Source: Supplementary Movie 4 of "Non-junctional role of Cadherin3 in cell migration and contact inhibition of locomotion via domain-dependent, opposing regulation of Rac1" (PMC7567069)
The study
The authors take mesendoderm from gastrula-stage (stage 11.5) Xenopus laevis embryos and film cells migrating on fibronectin-coated glass, as tissue sheets or as dissociated single cells. They express truncated forms of the adhesion molecule Cadherin3 (Cdh3) and test what these do to migration and to contact inhibition of locomotion, in which a cell stops or changes direction after colliding with another cell.

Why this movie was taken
It is one of the single-cell collision tests. The cells are dissociated mesendoderm cells expressing ΔE-cdh3, which is Cdh3 lacking its extracellular domain. They are plated on fibronectin in low calcium and magnesium medium, which lets them migrate and collide without aggregating. The supplement describes brightfield imaging on an inverted compound microscope, although the frames show pale grey cells on black; no fluorescent marker is stated. Single panel; frames 30 s apart according to the supplement (the methods say 15 s); printed clock 0 to 31 min. Scale bar 20 µm.

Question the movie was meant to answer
How do single cells expressing ΔE-cdh3 move before, during and after contact with another cell?

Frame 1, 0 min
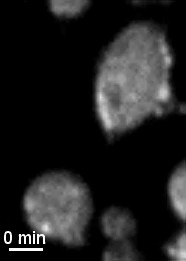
These are single mesendoderm cells, large and yolk-rich, from a gastrula whose mesendoderm would normally migrate as a sheet across fibronectin on the blastocoel roof. Integrins grip the fibronectin while actin-driven protrusions pull the cell forward. Cdh3 couples neighbours through its extracellular domain, and its cytoplasmic tail binds catenins that link to the cytoskeleton and to signalling. In other work on this tissue, tension on cadherin contacts inhibits protrusions at the attached rear and favours them at the free front (PMC11360141). ΔE-cdh3 keeps the tail but cannot bind another cell's cadherin, so it may signal without adhesion or compete for catenins; in other systems, cadherins cut this way dissociate tissue and speed the loss of native cadherins (PMC4133371). The test is whether cells expressing it still stop or turn after collision; low calcium should also weaken the adhesion of any remaining native cadherin.

At the start, the two largest cells are separate, with roughly 30 µm of open substrate between them. The upper cell is elongated, about 70 µm long, with a tapered point toward the lower cell and an irregular opposite flank beside a small satellite body, so it is probably spread and polarised. The lower cell, about 44 µm across, is nearly round with one blunt corner, suggesting weaker polarity. Two smaller cells or fragments nearby already appear to touch. One frame cannot establish which end leads, and the bright margins, without a stated marker, cannot be assigned to a protein.

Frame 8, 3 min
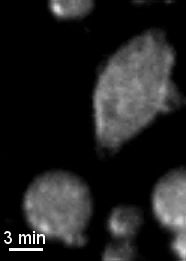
The upper cell is now migrating toward the lower one, which answers the earlier question of which end leads. Its tapered tip has advanced roughly 10 µm in 3 min and broadened into a thin, faint apron, while the opposite end has moved a few micrometres the same way and narrowed. Front advance with partial rear follow-through fits crawling: actin polymerisation probably extends the thin margin over fibronectin, new integrin adhesions hold it, and actomyosin draws the yolky body after it. A second thin process fans out from the flank beside the satellite body, so protrusion is not confined to one front.

The lower cell stays rounded and in place; its blunt corner breaks into small lobes, possibly blebs, without moving the body. Only about 17 µm now separates the pair, so for these two this is still pre-contact behaviour. A small cell, about 20 µm across, has meanwhile met the lower cell's other flank: it moves about 6 µm in, appears to touch at 1 to 1.5 min, then backs off about 9 µm by 3 min. That could be a contact response, but its other side stays joined to a further small cell, which could have pulled it back. Another rounded cell has moved about 9 µm inward from the side.

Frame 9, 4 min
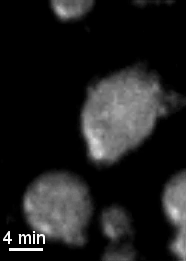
The upper cell's rear has now let go and is being pulled in, completing the step its front began. In about 30 s the trailing end shifts roughly 20 µm toward the body, while the front gains only 5–8 µm, so the cell shortens by about 12 µm and becomes rounder. This fast recoil probably reflects actomyosin contraction breaking rear integrin–fibronectin adhesions that had been stretched. The ragged, faint rear margin fits membrane still held at a few sites, and the flank process beside the satellite body stays put as the cell leaves, so it now looks more like a trailing attachment than a second front. The yolky body has filled most of the thin leading apron.

The lower cell remains round and stationary, about 12 µm away, so the rounding precedes any visible contact and cannot be called a collision response. The rounded cell at the side has moved back outward about 6 µm, which weakens the idea that it was migrating inward.

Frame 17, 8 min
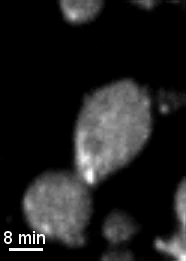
The migrating cell has now collided with its round neighbour. By 5 min it has freed its rear, leaving the flank process and its bright spot behind on the substrate, which supports the idea that this was a trailing attachment. Its blunt front slows as it nears the neighbour, from about 6 µm/min at 4 min to about 1 µm/min by 6 min. It first touches the neighbour's flank at about 6 min, and the contact is firm by 7 min. Because the slowing begins while open substrate still separates them, it is probably in part the pause after the recoil rather than a response to contact.

From 6.5 to 8 min, with the cells touching, the front sharpens into a bright wedge and pushes about 6 µm further along that flank, while the opposite end moves back about 4 µm. The cell has therefore lengthened rather than travelled. Probably the front keeps gripping fibronectin beside the obstacle while the rear spreads again, though rear spreading could also be an early sign of repolarisation.

The neighbour neither shifts nor visibly deforms, so there is no sign of strong pushing or pulling. After roughly 2 min of contact the migrating cell has not turned away. That is too soon to judge contact inhibition, and apparent touching does not show cadherin adhesion.

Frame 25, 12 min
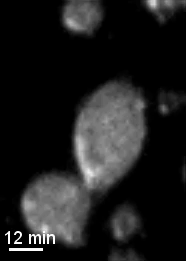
The migrating cell remains against its neighbour, now about 6 min after first touch, and has neither turned back nor separated. Its front creeps only about 4 µm further along the neighbour's flank, roughly 1 µm/min compared with several µm/min before contact. The sharp wedge blunts, and its intense spot spreads along the margin beside the contact, perhaps as the tip thickens or changes focus.

The opposite end stays almost in place while one shoulder draws in about 3 µm. A faint fringe there is too slight to call a new front, so my suggestion of early repolarisation is weakened. Probably fibronectin adhesions hold both ends while protrusion at the front is restrained. Blocked forward movement could explain the slowing as well as contact signalling could.

The neighbour stays round and shifts only about 1 µm. Elsewhere, one cell leaves the field and another moves inward about 6 µm, so movement continues away from this contact. The pair has stalled, but a full contact-inhibition response has not appeared.

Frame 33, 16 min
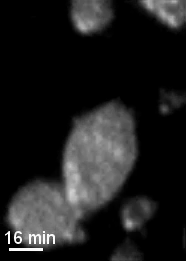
The stall was temporary: the migrating cell has crawled on, sliding past its neighbour instead of turning away. Between 12 and 13 min its rear jumps about 17 µm and its front about 13 µm along the neighbour's flank, again shortening the cell. That repeats the earlier step of rear release and recoil, so adhesions at the rear, and not only the contact, were probably holding it back. From 14 min the front barely advances, while the rear becomes pointed and spreads back about 4 µm, so the cell is lengthening again.

The neighbour, until now nearly fixed, shifts about 9 µm away while its lobed corner stays put as if anchored. It may be pushed, but it keeps drifting after the migrating cell stops advancing, so it may also be crawling. The flanks still touch.

About 10 min after contact, the migrating cell shows neither reversal nor separation. Weak contact inhibition would fit, but a glancing collision could look the same without a control.

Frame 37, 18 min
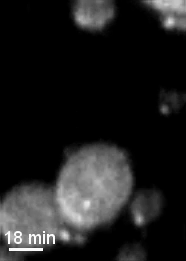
The migrating cell has released its rear again, the third such recoil, and has moved on past the contact without turning back. The rear holds at first, then jumps about 14 µm in 30 s and slows, for about 25 µm in all, while the front gains only about 9 µm. The cell therefore shortens from about 67 to 51 µm and becomes nearly round. The rear margin is ragged during withdrawal and ends smooth except for one faint tag, consistent with actomyosin tension breaking adhesions at different moments. The recoils come before and after collision, so they look like this cell's ordinary stepping cycle rather than a contact response.

The neighbour shifts about 6 µm further away, leaving its lobed corner largely in place, now probably a trailing attachment. Most of the shift comes between 16.5 and 17.5 min, together with the migrating cell's jump, so a push explains this part well, although crawling remains possible. If it is crawling, this could be a directional response by the neighbour. The flanks still touch, and the migrating cell now also reaches the small cell on its other side.

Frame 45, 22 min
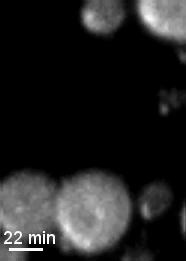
The migrating cell keeps going past its neighbour, and its crawling has become smoother. Front and rear both advance about 15 µm in 4 min, so it stays nearly round, about 50 µm long, with no stretch and snap. Rear adhesions are probably now releasing as fast as new ones form at the front, so the recoil cycle I described is not its only way of moving.

The neighbour moves about 7 µm the opposite way, mostly before 20 min, as the bright spot at its lobed corner disappears, perhaps released or overrun. Being pushed forward cannot explain this; recoil from a lost attachment, crawling or shear along the shared flank could. The two still touch, so any grip between them is weak enough to let them slide.

The small cell on the other side shifts about 6 µm outward and separates by 22 min, leaving no visible tether. It may be moving away in response to contact, but the large cell does not turn, which remains consistent with weak contact inhibition in that cell.

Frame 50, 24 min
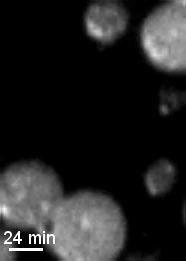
The migrating cell keeps crawling past its neighbour without turning back. Its rear advances about 12 µm, quickly at first and then almost stopping by 24 min, while its front leaves the field. The neighbour moves about 6 µm the opposite way and slows at the same time, so the pair slide past each other. Their contact shifts to the migrating cell's rear flank and a gap opens beside it, crossed by a faint strand that could be a membrane tether. This probably reflects both cells crawling against weak mutual grip, though shear at the contact could also move the neighbour.

The small cell travels about 13 µm further, also opposite to the migrating cell, after they had visibly separated. Active crawling now looks likelier than a push, and could be a contact-triggered response.

Another large cell moves inward about 18 µm in a smooth, steady advance toward the stationary remnant left behind earlier. It shows that fast crawling here does not require a collision.

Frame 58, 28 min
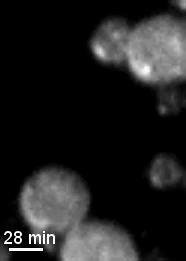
The neighbour has reversed course and is moving with the migrating cell instead of sliding away from it. It starts slowly, creeping about 6 µm between 24.5 and 27.5 min and speeding up, while the migrating cell's rear gains only about 4 µm. Then both jump: by 28.5 min the neighbour has shifted about 10 µm further, most of it within 30 s, across the migrating cell's wake, and that cell's rear has advanced about 11 µm. The neighbour keeps its round shape, with faint strands trailing from its lower flank. An attachment at its far side probably gave way, letting it push the migrating cell on, though crawling or a pull across the contact could do the same. The shared timing suggests mechanical coupling, not repulsion. The small cell beside them has slowed to about 5 µm in 4 min.

The incoming large cell and a smaller rounded one converge and touch at about 27 min. The smaller cell's sideways approach then reverses by about 4 µm while it keeps moving inward. The large cell's flank follows it, so a push fits as well as a contact-triggered turn.

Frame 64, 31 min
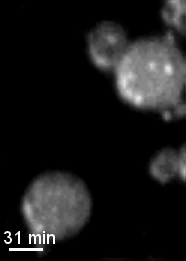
The migrating cell has finally separated from its neighbour, by leaving it behind rather than reversing. Its rear advances more than 20 µm and exits the field. The neighbour follows about 6 µm, then springs back about 3 µm as contact breaks between 29 and 30 min, and afterward stays nearly still. This recoil favours a pull across the contact, so the push I preferred earlier looks less likely. Probably a weak, residual attachment yielded to the migrating cell's traction; which molecule held it is unknown.

The incoming large cell keeps crawling, its body moving about 14 µm. It slides past the smaller cell, still touching it, and reaches over the abandoned remnant, whose bright spot then shifts about 4 µm. Neither contact visibly stops it.

Both large cells therefore migrate through collisions, consistent with weak contact inhibition in ΔE-cdh3 cells. The main pair stayed in contact for about 23 min, whereas in the paper's wild-type collision movie two cells touch for only about 3 min, then part and move apart. That contrast supports the reading, but it compares single pairs, and glancing geometry and a nearly immobile neighbour could contribute here.

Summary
Mesendoderm cells crawl by gripping fibronectin, probably through integrins, extending an actin-driven front and contracting a yolky body forward. ΔE-cdh3 keeps the cadherin tail but cannot bind another cell's cadherin. The large migrating cell alternated stretching with abrupt rear release at about 3–5, 12–13 and 17–18 min, and left a remnant on the substrate. It was already slowing when it touched a rounded, stationary neighbour at about 6 min. It lengthened and crept, then slid along the neighbour's flank from 12–13 min without turning back. From 18 to 22 min it crawled smoothly, front and rear keeping pace. The neighbour shifted away, then opposite to the migrating cell; from about 25 min it crept back toward it, and both jumped together at about 28 min. The neighbour sprang back slightly when contact broke between 29 and 30 min, which suggests weak mechanical coupling. The migrating cell then left the field. A second large cell crawled in, touched a smaller cell at about 27 min and kept going over the remnant.

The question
The movie answers this partly. Before contact, the migrating cell makes one stretch-and-release step toward its neighbour (0–4 min). During contact it moves slowly for several minutes (8, 12 min), then slides past (16–24 min). Afterwards it leaves onward rather than reversing (28–31 min). The incoming large cell also continues through contact (28–31 min). Both fit weak contact inhibition. The paper's other movies agree: a wild-type pair parts after about 3 min of contact, a wild-type cell in the Rac1 movie turns away after roughly 8 min with its Rac1 signal moved to the side away from contact, and a ΔE-cdh3 cell in the matching movie stays attached to its partner until filming ends at 17 min. Here contact lasted about 23 min. However, the main collision was glancing, the neighbour showed little polarity, the migrating cell's front left the field by 24 min, and smaller cells did change course. One pair per condition cannot give a rate or prove that ΔE-cdh3 is the cause.

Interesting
First, the neighbour ends almost where it began (0 and 31 min), after an excursion of roughly 20 µm by 24 min. It may have been displaced mechanically rather than migrating persistently. I am moderately sure of the return, less of the cause; traction force microscopy with a membrane label could separate crawling from passive dragging.

Second, the migrating cell glides smoothly only from about 18 to 23 min. Its rear then nearly stalls from 24.5 to 27.5 min and jumps about 9 µm in 30 s, so stretch-and-release may be interrupted rather than replaced. Rear adhesion turnover may vary along its path. The change of pace is fairly clear, its cause unknown; imaging labelled paxillin and myosin, or varying fibronectin density, would test this.

Third, the small cell approached the round neighbour and backed away at 1–3 min, and later moved about 14 µm between 8 and 16 min, before the large cell reached it at about 18 min. The first retreat could be a contact response or a pull from the cell joined to it. The later movement weakens my suggestion that contact triggered its departure, although an unseen thin protrusion could have touched it earlier. Confidence is low; membrane-labelled TIRF imaging could show first contact.

